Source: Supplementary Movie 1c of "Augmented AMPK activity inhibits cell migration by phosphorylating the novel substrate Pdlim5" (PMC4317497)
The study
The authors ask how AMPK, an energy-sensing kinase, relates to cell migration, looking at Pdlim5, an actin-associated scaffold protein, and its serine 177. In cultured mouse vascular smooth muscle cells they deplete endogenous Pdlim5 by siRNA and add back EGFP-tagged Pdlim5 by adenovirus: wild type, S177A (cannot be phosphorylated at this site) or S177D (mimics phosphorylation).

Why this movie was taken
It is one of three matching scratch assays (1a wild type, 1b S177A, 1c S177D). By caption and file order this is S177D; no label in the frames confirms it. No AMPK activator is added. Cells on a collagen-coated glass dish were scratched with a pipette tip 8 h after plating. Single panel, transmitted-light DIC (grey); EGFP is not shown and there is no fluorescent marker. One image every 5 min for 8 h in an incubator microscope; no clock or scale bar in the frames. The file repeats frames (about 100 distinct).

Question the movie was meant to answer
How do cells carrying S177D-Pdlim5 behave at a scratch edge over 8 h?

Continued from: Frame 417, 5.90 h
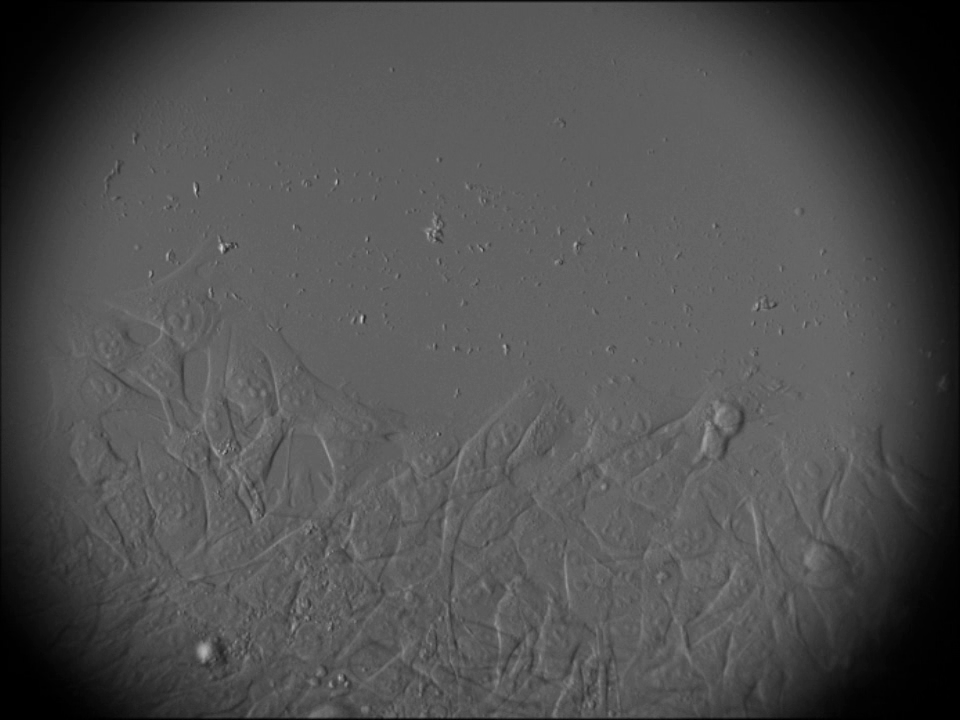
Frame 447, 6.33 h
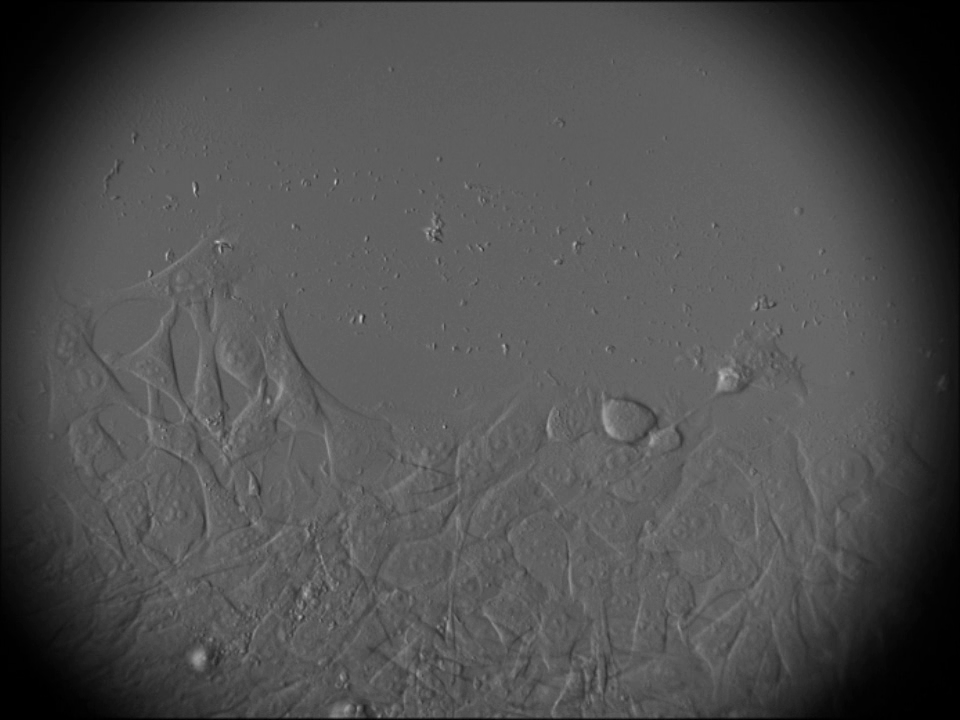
The leading end now strains under its own advance: the front cell's nucleus follows its process and the cell spreads a ragged edge around the remnant it had reached, while cells behind it narrow into spindles. From about 6.0 h, the gaps between them widen, bridged by taut strands, so traction at the front probably exceeds cell-cell adhesion. The single hole I saw earlier is no longer distinct, suggesting cells re-covered it.

At the far end, the two rounded bodies separate by 6.11 h. One moves into the gap and lodges, still thick, against the ragged fringe; the other moves back along the margin. A thin strand joins them by 6.26 h, perhaps a cytokinetic bridge or retraction fibre, which makes division more likely but does not prove it.

Beside them, a front cell swells into a smooth dome by 6.33 h, within about 5 min, from contraction or early mitosis. Deeper in, the domed pair finally lowers and spreads into two flat cells by about 6.3 h, which fits very late re-adhesion of the daughters. The central margin gains little.

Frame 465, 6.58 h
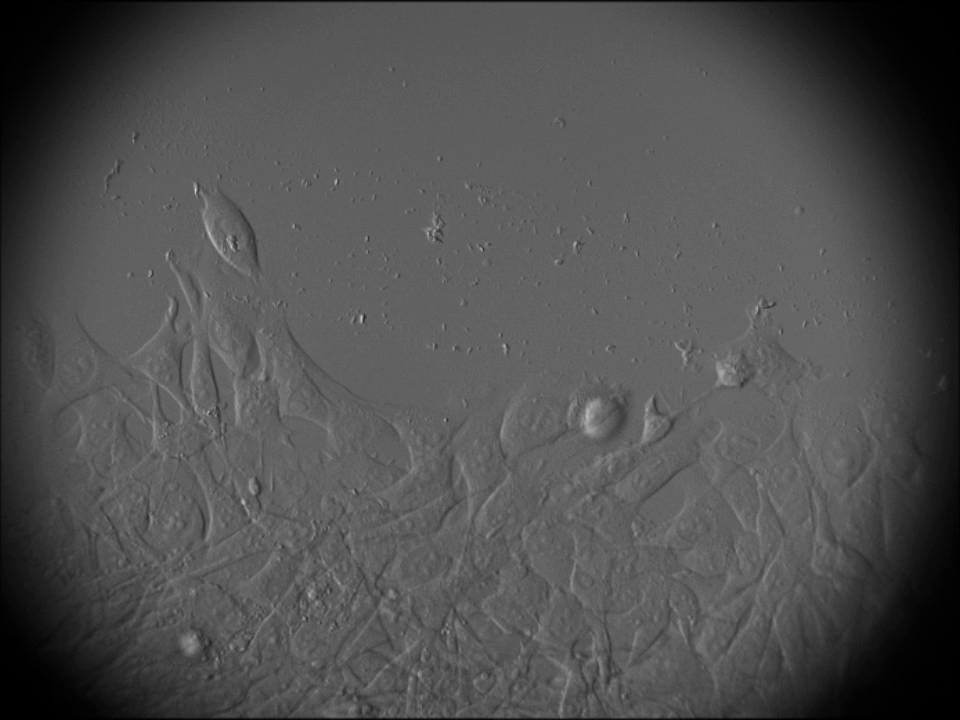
The leading end loses its mechanical link to the sheet when its front cell breaks away. Between 6.37 and 6.41 h this cell collapses from a broad, spread shape into a compact mound on the remnant, and the arc joining it to its neighbour disappears. Followers are left with blunt, drawn-in tips, so cell-cell contacts or rear adhesions probably failed under tension. By 6.50 h the cell has re-polarised into a spindle whose tip reaches a remnant farther ahead. A very thin tether may remain.

The central dome becomes a sphere by 6.41 h, ringed by short spikes, probably retraction fibres. A faint line crosses it from about 6.50 h, perhaps a metaphase plate, making mitosis more likely, but it has not cleaved.

The strand between the two far-end bodies persists and the forward body stays thick, while the ragged fringe becomes a pointed lamella reaching a remnant. Behind the margin, a smooth gap opens by 6.41 h beside a narrowing cell, suggesting retraction within the sheet.

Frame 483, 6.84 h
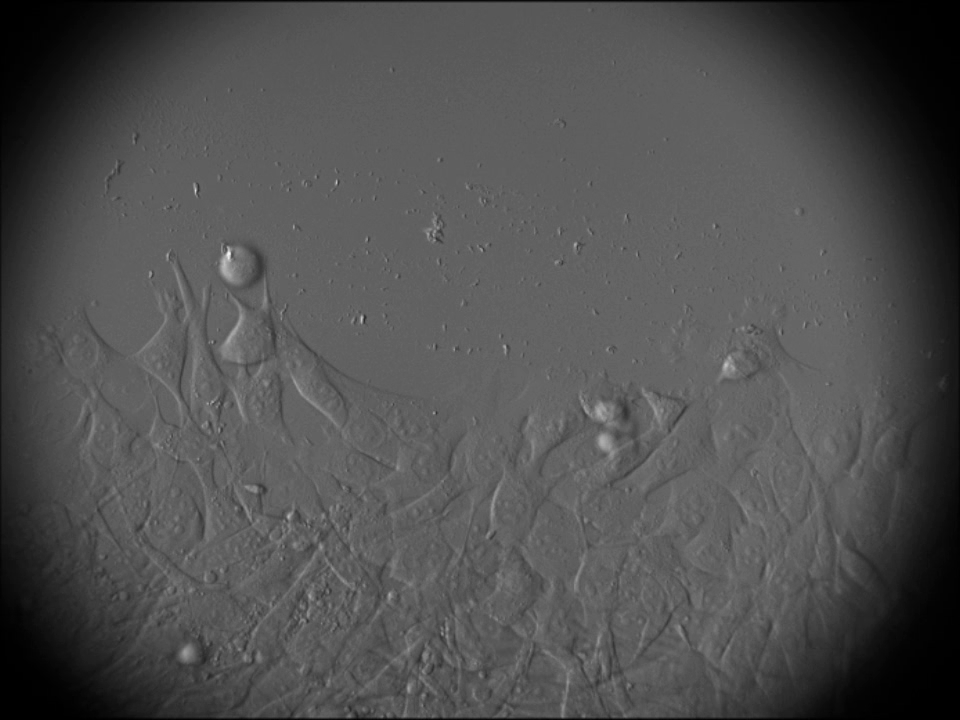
The breakaway cell loses its grip on the collagen, probably because it is rounding up to divide, so its re-polarisation did not last. Between 6.62 and 6.67 h, about one imaging interval, the spindle lets go of the remnant ahead and draws back to its rear end, toward the sheet, as a smooth sphere. It is still smooth and round at 6.84 h, without blebs or re-spreading. Recoil after adhesion failure could start this way, but a smooth, lasting sphere looks like the central front cells that rounded before cleaving, and cells entering mitosis are known to dismantle focal adhesions and pull in their margins (PMC9106588). It has not yet divided.

Behind it, a follower contracts into a wedge with concave sides by 6.84 h, and a neighbour narrows to a spindle beside widening gaps, so this end has given up ground.

In the same brief step the central sphere becomes two rounded bodies, upper one lumpy at first, which strongly supports the mitosis I suggested. The rearward far-end body re-spreads into a triangle and its strand is no longer clear, consistent with late abscission, while the pointed lamella draws back with its remnant. S177D's role stays unresolved.

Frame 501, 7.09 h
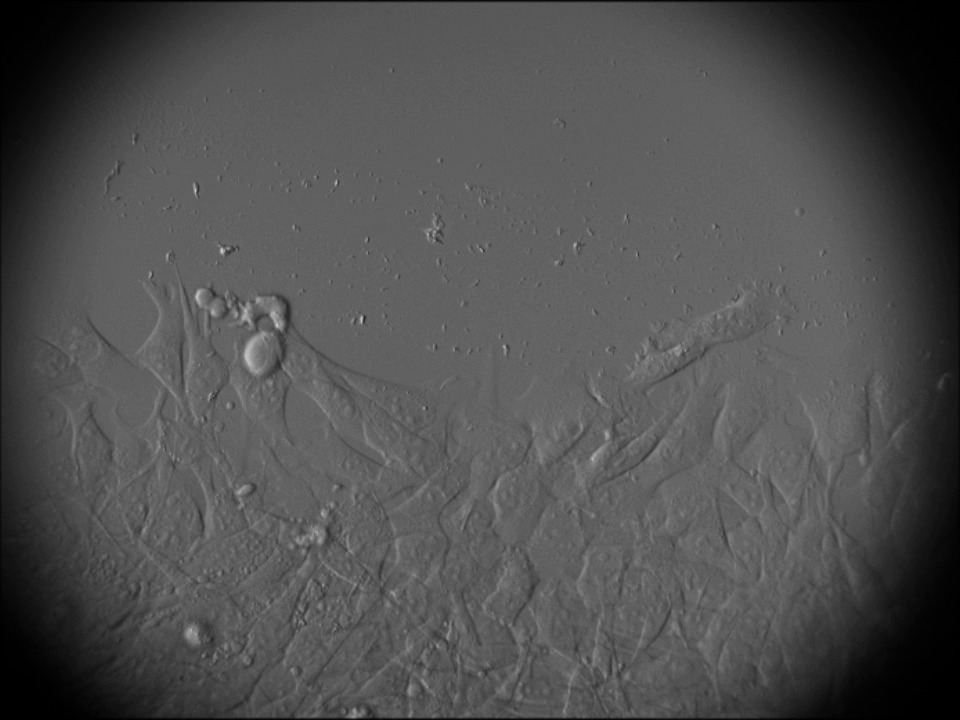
Cells at the leading end let go of the substrate to divide, while those at the other end regain it. The breakaway sphere elongates with a slight waist by 6.92 h, as in cleavage, and by 7.01 h it is two irregular masses joined by a string of lumps, one on the tips of its followers and one beside the neighbouring front cell. By 7.09 h it has settled back against the sheet as a set of beads on one side and a lobed mass on the other. This order, from smooth sphere to waist to two masses, fits cytokinesis with daughters that bleb before they re-spread; blebbing death or a failed division stays possible until they flatten.

The wedge-shaped follower rounds into a smooth sphere by 6.92 h and stays round, so it too is probably entering mitosis rather than simply contracting.

The central pair flattens, the lower cell by about 7.01 h and the upper by 7.09 h, confirming that division. At the far end, the thick forward body re-spreads into an elongated cell with ruffled ends, meeting the triangular one. Its re-adhesion strengthens division there and regains ground. Deeper in, material near the vesicle cluster condenses into a lumpy mass, perhaps a dying cell.

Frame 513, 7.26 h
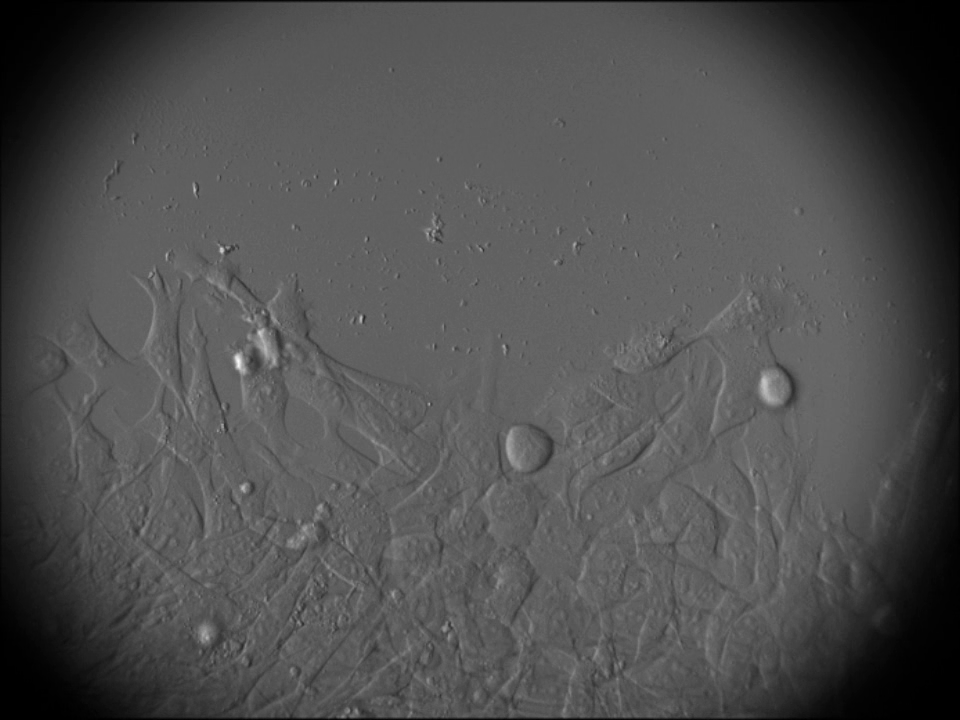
At the far end the flank of the sheet loses ground as a flat edge cell rounds up. By 7.18 h, within about one imaging interval, this broad cell draws into a teardrop, and by 7.26 h into a sphere tethered to the outpost ahead. The substrate it had covered is bared, and the strip of cells at the edge of view pulls away on the other side, while the remnants in the gap stay put. A central front cell rounds up in parallel, so both may be entering mitosis, though recoil under tension could explain the tethered one.

At the opposite end, the round follower becomes two stacked bodies by 7.18 h that separate sideways by 7.26 h, which supports the mitosis I suggested, although neither has re-spread. The two halves of the breakaway cell regain their grip: the beaded half flattens into a long lamella reaching toward the remnant ahead, and the lobed half spreads as a second thin-edged patch beside it. Two bodies re-spreading make division with blebbing daughters the best reading, with death now unlikely, and they regain ground. S177D's role stays unresolved.

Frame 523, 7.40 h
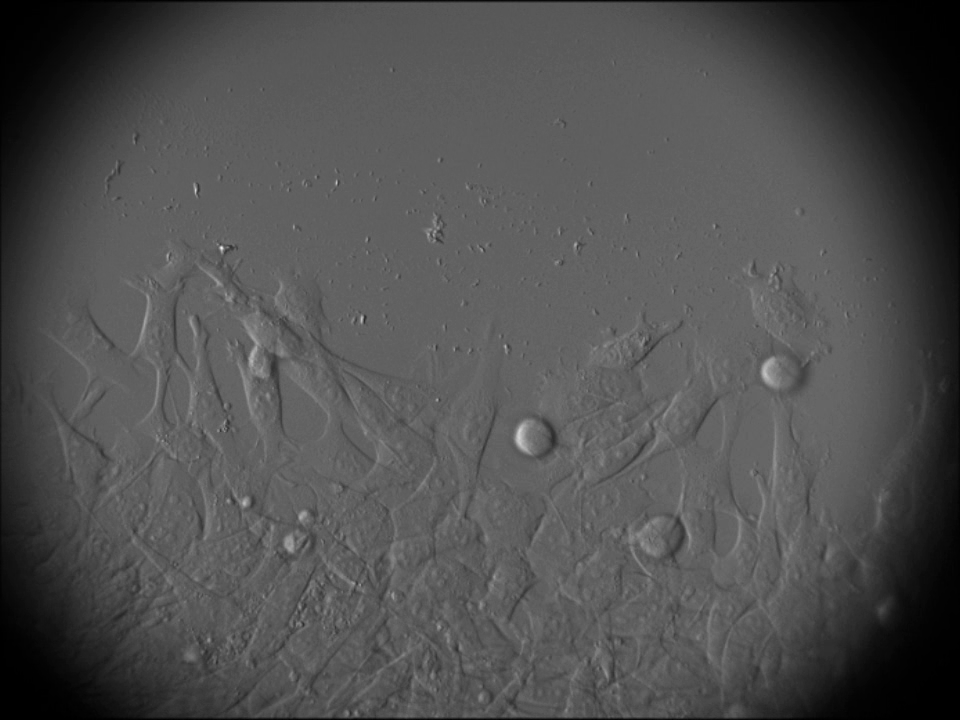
The far-end margin now breaks into separate cells, probably under contractile tension. By 7.33 h the narrow link between the outpost and the elongated cell beside it has parted, and each draws into a compact, ragged body around remnants, so cell-cell contacts or the stretched lamella probably failed. By 7.40 h smooth openings separate narrowing cells behind them, as if pulling exceeds adhesion.

The tethered sphere stays smooth and shifts slightly toward the outpost, and the central front cell tightens from a broad dome into a sphere by 7.33 h. Neither has cleaved, but persistent rounding favours mitosis over recoil. Deeper in, another cell domes by 7.33 h and is nearly spherical by 7.40 h, perhaps also entering mitosis.

At the opposite end, the two bright bodies lower and elongate into their neighbours, strengthening division there, while gaps widen between spindle-shaped followers. The lumpy deep mass condenses further, consistent with a dying cell. Net advance is small, and S177D's role stays unresolved.

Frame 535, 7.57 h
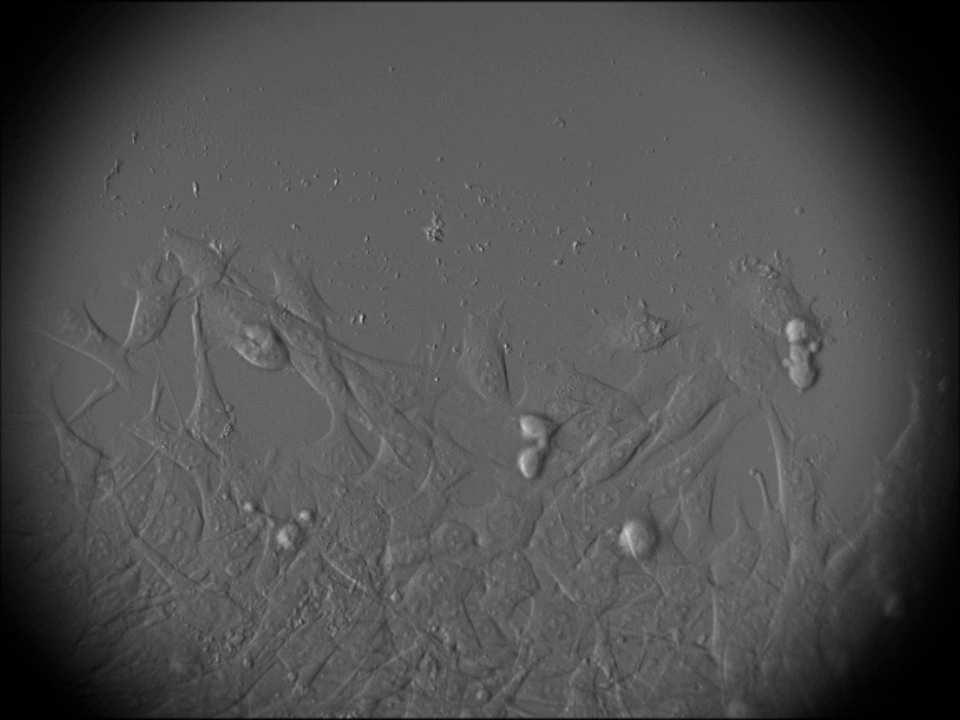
Two rounded cells at the margin now divide, settling most of the doubt about whether they were in mitosis or recoiling. The central sphere pinches into two smooth bodies by 7.49 h, within about one imaging interval, as expected when an actomyosin ring constricts the cell equator. By 7.57 h the pair lose their round outlines and stay joined at one side, probably as re-adhesion begins. The tethered sphere turns lobed in the same step, then becomes two bodies studded with small blebs beside the outpost. Cytokinesis with cortical blebbing fits best, but blebbing death remains possible until they spread. The deep domed cell tightens into a sphere, strengthening possible mitosis there.

At the leading end, a spindle-shaped follower releases its rear by 7.49 h and gathers against the front group, merging gaps into one large opening. By 7.57 h it has lowered and a nucleus shows, suggesting rear adhesion failure and re-spreading rather than division. A central cell's narrow process becomes a broader, spiky front with its nucleus close behind, but net advance stays small.

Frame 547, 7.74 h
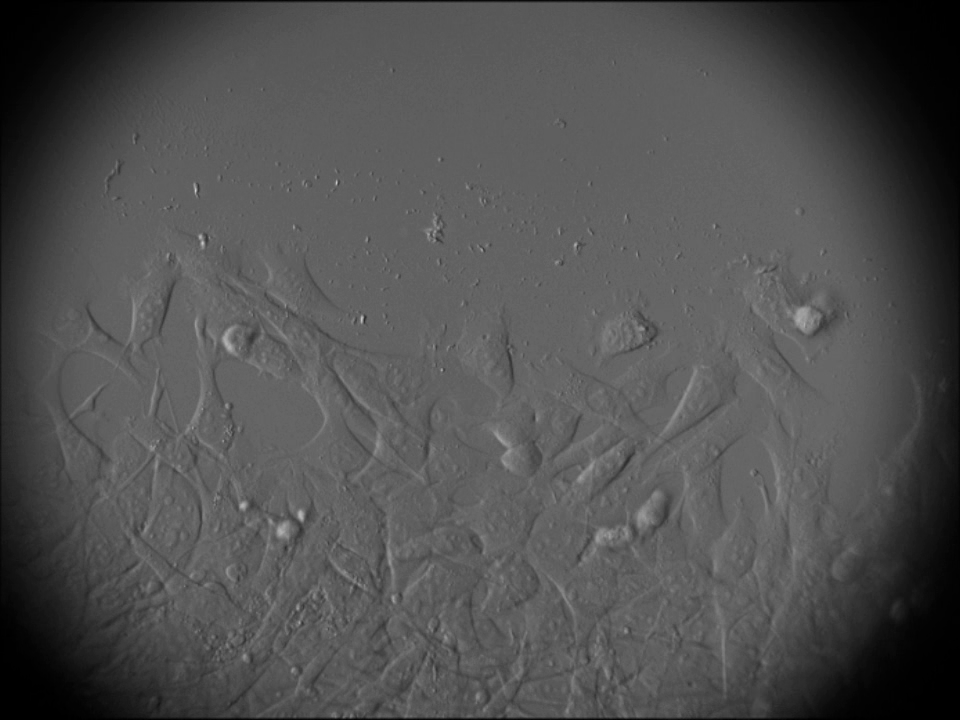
The sheet's late activity is mostly division, with little advance. The deep sphere was in mitosis: it turns lobed and rough on one side by 7.66 h, then by 7.74 h becomes two separate elongated bodies, one smoother and one still lumpy, as expected when daughters bleb before re-adhering. The central daughters broaden against each other by 7.66 h and lower by 7.74 h, the upper one more, so re-adhesion confirms that division.

At the far end, the blebbing pair draws together into a lumpy cluster by 7.66 h, and only one thick, rough body is distinct at 7.74 h. Its partner may have flattened, but failed cytokinesis or death is also possible. The isolated cell nearby pulls in its ragged skirt and thickens, probably by contraction.

At the leading end, the gathered follower has a raised dome beside a flatter nucleated body, so my re-spreading reading was at best partial. Openings behind the front persist or widen as cells narrow around them, so tension still seems to exceed adhesion there.

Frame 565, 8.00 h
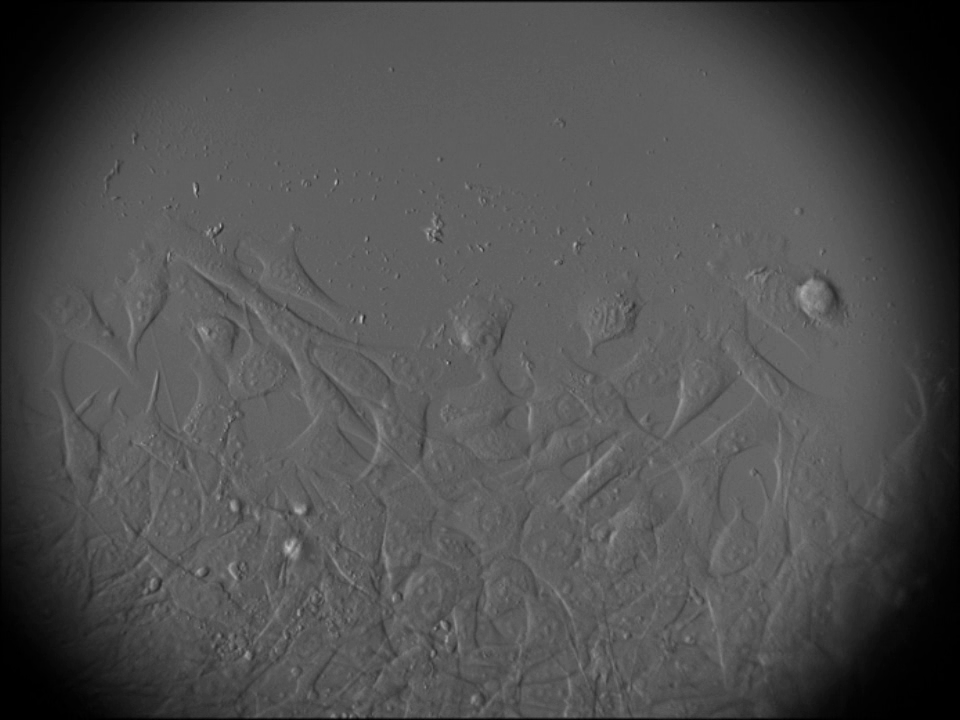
The last interval is mostly re-adhesion, as freshly divided or rounded cells regain their grip on the collagen. The central daughters flatten by 7.83 h. The deep pair follows by about 7.91 h, its lumpier member last, which confirms that division. At the leading end, the raised dome also lowers beside its nucleated neighbour and both spread into the opening, so my re-spreading reading was better than I allowed.

At the margin, a central cell gathers into a thick, ruffled body ahead of a narrow neck, and the isolated cell beside it forms a tapered rear, both probably polarising. The far-end outpost spreads a thin, scalloped fan into the gap, but the blebbing body beside it smooths into a sphere by 7.91 h and stays round, so failed cytokinesis or detachment remains possible.

Against the fixed remnants, the front has gained roughly two cell lengths in 8 h, across the whole margin and somewhat faster in the second half. The gap still stays wide open, because front cells repeatedly draw back or round up after protruding. That could fit slowed or poorly sustained migration with S177D, but only the matching movies can test it.

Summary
Vascular smooth muscle cells at a scratch edge move by a cycle: actin assembly (as known from other work) pushes out a thin lamella, adhesions hold it to collagen, contraction draws the body up and the rear releases. DIC shows the shape changes but not the molecules. Until about 2 h, front cells mostly spread, contracted and re-spread, with patchy gain. From 2.4 to 4.4 h nuclei began following protrusions, and by 5.9 h the end that had lagged was leading. Holes then opened behind the front, and a front cell broke away near 6.4 h, rounded near 6.65 h and probably divided near 6.9 h. Divisions were frequent, both deep in the sheet and among front cells (near 5.2, 6.65, 6.9, 7.2 and 7.5 h). Much of the sudden rounding at the edge was therefore mitotic rather than simple loss of grip. Measured against fixed remnants, the front gained roughly two cell lengths by 8 h, somewhat faster in the second half. The front was by then loose, with several nearly isolated cells.

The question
Cells presumed to carry S177D-Pdlim5 do enter the gap, but slowly. Measured the same way, their front advanced about half as far as in movie 1a (wild type by caption) and about a third as far as in movie 1b (S177A) over the first 4 h and again over the first 6 h. By 8 h those two sheets reach the far side of the view over most of their width, while this gap stays open. Lower migration with S177D fits these three movies. It also fits later work with the same constructs, which reports fewer lamellipodia, jagged edges, larger focal adhesions at the cell edge and slower wound closure with S177D (PMC8342753). The limits are one movie per construct, identity by caption only, margins of different starting shape, and an assumed equal magnification. Thin edges still form here (2.38 h) and nuclei follow (5.90 h), so protrusion is not abolished. Divisions and holes also occur in the other movies, so neither is specific to S177D. Construct expression, residual endogenous Pdlim5, Rac1 activity and adhesions are not visible.

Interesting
First, a deep cell probably divided into three (1.8-2.3 h), and all three bodies re-spread. A multipolar spindle, perhaps in a polyploid cell, would explain this. I am moderately sure, since an overlapping neighbour could mislead. Labelled histone and centrosomes, plus ploidy counts, would test it.

Second, front cells stop to divide and their daughters re-adhere, usually within about half an hour, though one deep pair took about two hours. Rounding drops a front cell's protrusion and bares substrate, then two new edge cells spread. The divisions are clear; their net effect on advance is a guess. Tracking lineages with and without a proliferation block, across all three constructs, would separate division from migration.

Third, the sheet opens internally and some contacts part suddenly (5.8-7.4 h). Tension probably exceeds cell-cell adhesion, with mitotic rounding of neighbours contributing. I am fairly sure of the openings, less so of the cause. If S177D enlarges adhesions, as reported, cells that hold the substrate firmly might pull apart from each other instead; this is a guess. Traction force microscopy, paxillin and cadherin imaging, and mild myosin inhibition in all three constructs would test it.

